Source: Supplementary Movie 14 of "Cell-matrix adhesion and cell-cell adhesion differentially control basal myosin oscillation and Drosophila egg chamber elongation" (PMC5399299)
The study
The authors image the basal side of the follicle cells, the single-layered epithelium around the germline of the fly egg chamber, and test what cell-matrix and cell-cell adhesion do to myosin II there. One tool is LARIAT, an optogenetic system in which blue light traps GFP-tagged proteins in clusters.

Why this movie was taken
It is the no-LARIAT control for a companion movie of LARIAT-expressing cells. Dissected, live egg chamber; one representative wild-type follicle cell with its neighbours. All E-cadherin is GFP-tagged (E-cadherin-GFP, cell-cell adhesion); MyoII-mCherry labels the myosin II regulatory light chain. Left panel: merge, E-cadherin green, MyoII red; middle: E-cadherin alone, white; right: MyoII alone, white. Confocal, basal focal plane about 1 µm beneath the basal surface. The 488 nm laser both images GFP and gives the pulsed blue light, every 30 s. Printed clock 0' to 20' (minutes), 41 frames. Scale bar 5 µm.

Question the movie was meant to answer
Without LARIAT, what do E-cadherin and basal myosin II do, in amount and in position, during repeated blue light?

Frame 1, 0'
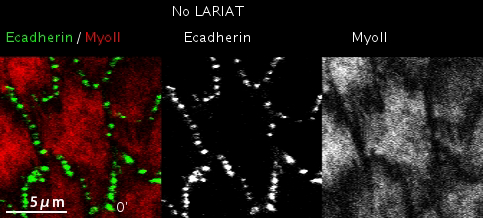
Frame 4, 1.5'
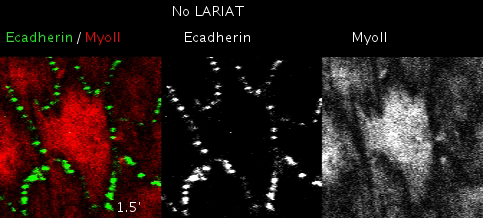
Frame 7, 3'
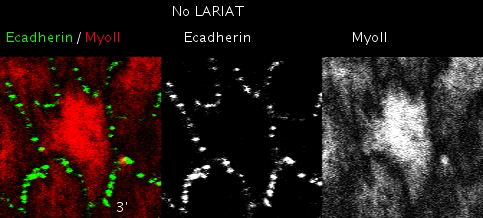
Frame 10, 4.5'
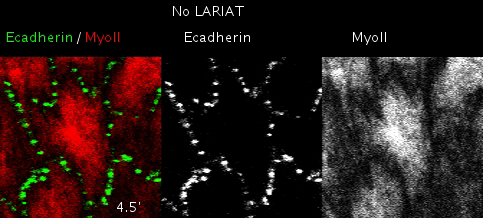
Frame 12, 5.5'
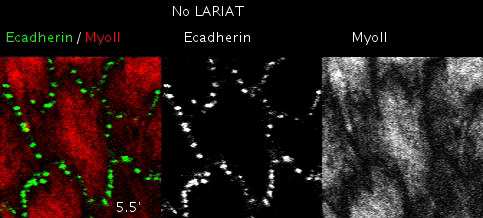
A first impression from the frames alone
The central cell and the cell below alternate basal myosin II pulses, close to anti-phase, for the whole movie. Frames: the central cell is loaded near 2-4', 10-13' and 18.5-20', when the cell below is poor in MyoII or losing it. The cell below is loaded near 4.5-7' and 14-17', when the central cell is falling or low. The left neighbour shows a similar alternation: loaded at 0', 6-9' and 14-17', low near 3-4', 11-12' and 20'. The earlier summary used the upper-right cell, whose phase slides, to argue for independent rhythms, but this pair keeps its opposite phase for about two cycles. Inference: these two cells meet end to end along the contraction axis, so one cell's pull stretches the other. Stretch could delay the neighbour's assembly or set its next pulse through Rho kinase. Two unrelated oscillators with similar periods could also stay opposed over only two cycles.

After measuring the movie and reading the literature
Neighbouring egg-chamber cells pulse out of step
One follicle cell takes turns loading basal myosin with 2 of its 7 neighbours in this 20-minute movie, but the timing slides, the 3 neighbours lying nearest the fibre axis do not alternate with it, and cells that do not touch alternate just as often, so nothing here shows that one cell sets its neighbour's beat.

What decides whether one cell times another cannot be tested here: there are two cycles, no perturbation of a single cell, and mostly cropped neighbours. What can be counted goes against the end-to-end idea.

The alternation itself is in the pixels. The central cell peaks at 2.5 and 11.5 min; the lower cell is lowest at 1.5 and 11.5 min and peaks near 6 and 16 min; the left cell is also largely opposed. So 2 of 7 neighbours oppose the central cell (about -0.64 and -0.57), and this survives moving or shrinking the regions. E-cadherin on the shared lower border does not follow either cell, although E-cadherin on two other borders correlates moderately with the central cell, so a small focus or drift contribution remains possible.

The phase is not held: -0.44 in the first half, -0.96 in the second. Nor are the two cells clearly end-to-end: the border averages 6-16 degrees from the fibre axis, with a more transverse upper part.

The 3 neighbours nearest the fibre axis are not opposed to the central cell. Opposition is as common without contact as with it, 3 of 14 pairs each. Independent oscillators would give at least one such neighbour in 75% of simulated fields. In three other movies, 0 of 13 central-neighbour pairs were opposed, with approximate regions.

Several measurements resist a picture of complete independence. The left and upper-right cells, which do not touch, are opposed at -0.95, beyond all surrogates; the central and upper-right cells are unusually in phase (p 0.001); and central-left has p 0.046. Surrogates are weak with two cycles, but a tissue-scale pattern is not excluded. The shared border also lies nearer whichever cell is loaded, which fits force transmission, though drift was not removed and position says nothing about timing.

The paper plots only the central cell (Figure 8b); keyword passages of its text and supplement gave no neighbour-phase analysis. A review already states that contractions are non-synchronous and that coupling is unresolved, and a 2018 study says the oscillation is not controlled by cortical tension. Left as new are only these pairs' phase values. My reading, for this movie only, is ordinary asynchrony, about 75% likely; its cause is untested.

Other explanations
1. Tissue-scale phase pattern or wave, giving both in-phase and opposed cells without contact. About 12%. For: L-UR (-0.95) and C-UR (0.57) exceed their surrogates. Against: no ordered gradient tested; field too small.
2. Stretch by one cell sets its end-to-end neighbour's timing. About 8%. For: the upper C-B border lies nearer whichever cell is loaded (r -0.74 with C, +0.55 with B), lower border -0.51 and +0.39. That is position, not timing, and whole-field drift was not removed (excursion in frames 13-16). Against: 0 of 3 near-axis neighbours are opposed; phase slides; 0 of 13 pairs elsewhere.
3. Inhibition or load-sharing between side or oblique neighbours (B, L). About 3%. Against: side neighbours UR and R are not opposed to C.
4. Focus tilt, drift, bleaching or display scaling. About 2% as the main cause. For: E-cadherin at two other borders correlates with C (-0.53, 0.47). Against: C-B border E-cadherin is unrelated to C or B, and results hold to region shifts and normalisation.

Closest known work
Nearest, opened: PMC7961075, a review saying contractions are non-synchronous between cells (citing He et al. 2010) and that it is unclear whether neighbouring cells' oscillations are coupled; it says the mechano-transduction model of Koride et al. 2014 was challenged by Qin et al. 2018. Same: tissue, oscillation, asynchrony, and the question asked. What is left as new: only the phase values of these particular pairs in one movie; no mechanism.
PMC5865161, Qin 2018 (opened): basal oscillation not controlled by cortical tension; ROCK/phosphatase oscillator. No neighbour-phase passage returned.
PMC4656187 (opened): amnioserosa, apical; neighbour pairs sorted into correlated, uncorrelated and anti-correlated myosin phase; anti-phase neighbours facilitate each other's shape change.
PMC4759631 (opened), PMC11001887 (opened), PMC3997421 (opened): related oscillation or mechanics; no matching neighbour-phase result in the passages read.
PMC4230628, Koride 2014: tried, not in the open collection; known only through the review. He et al. 2010: not opened.

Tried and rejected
Duplicate, saturation, focus and drift checks. Region erosion and shift. Lagged correlations: best lags of either sign, often at the window edge, uninformative for two cycles. Border tracking without drift removal: suggestive only. Other movies, approximate rectangular regions: Movie 10 centre versus neighbours 0.05 to 0.37; Movie 12 -0.17 to 0.38; LARIAT Movie 15, trend removed, 0.01 to 0.36. Pairs not involving the centre varied too: Movie 10 LR-bottom 0.68, Movie 12 L-UL 0.65 and LL-LR -0.45. Not run: drift-corrected border motion, a wave test, full cell segmentation.

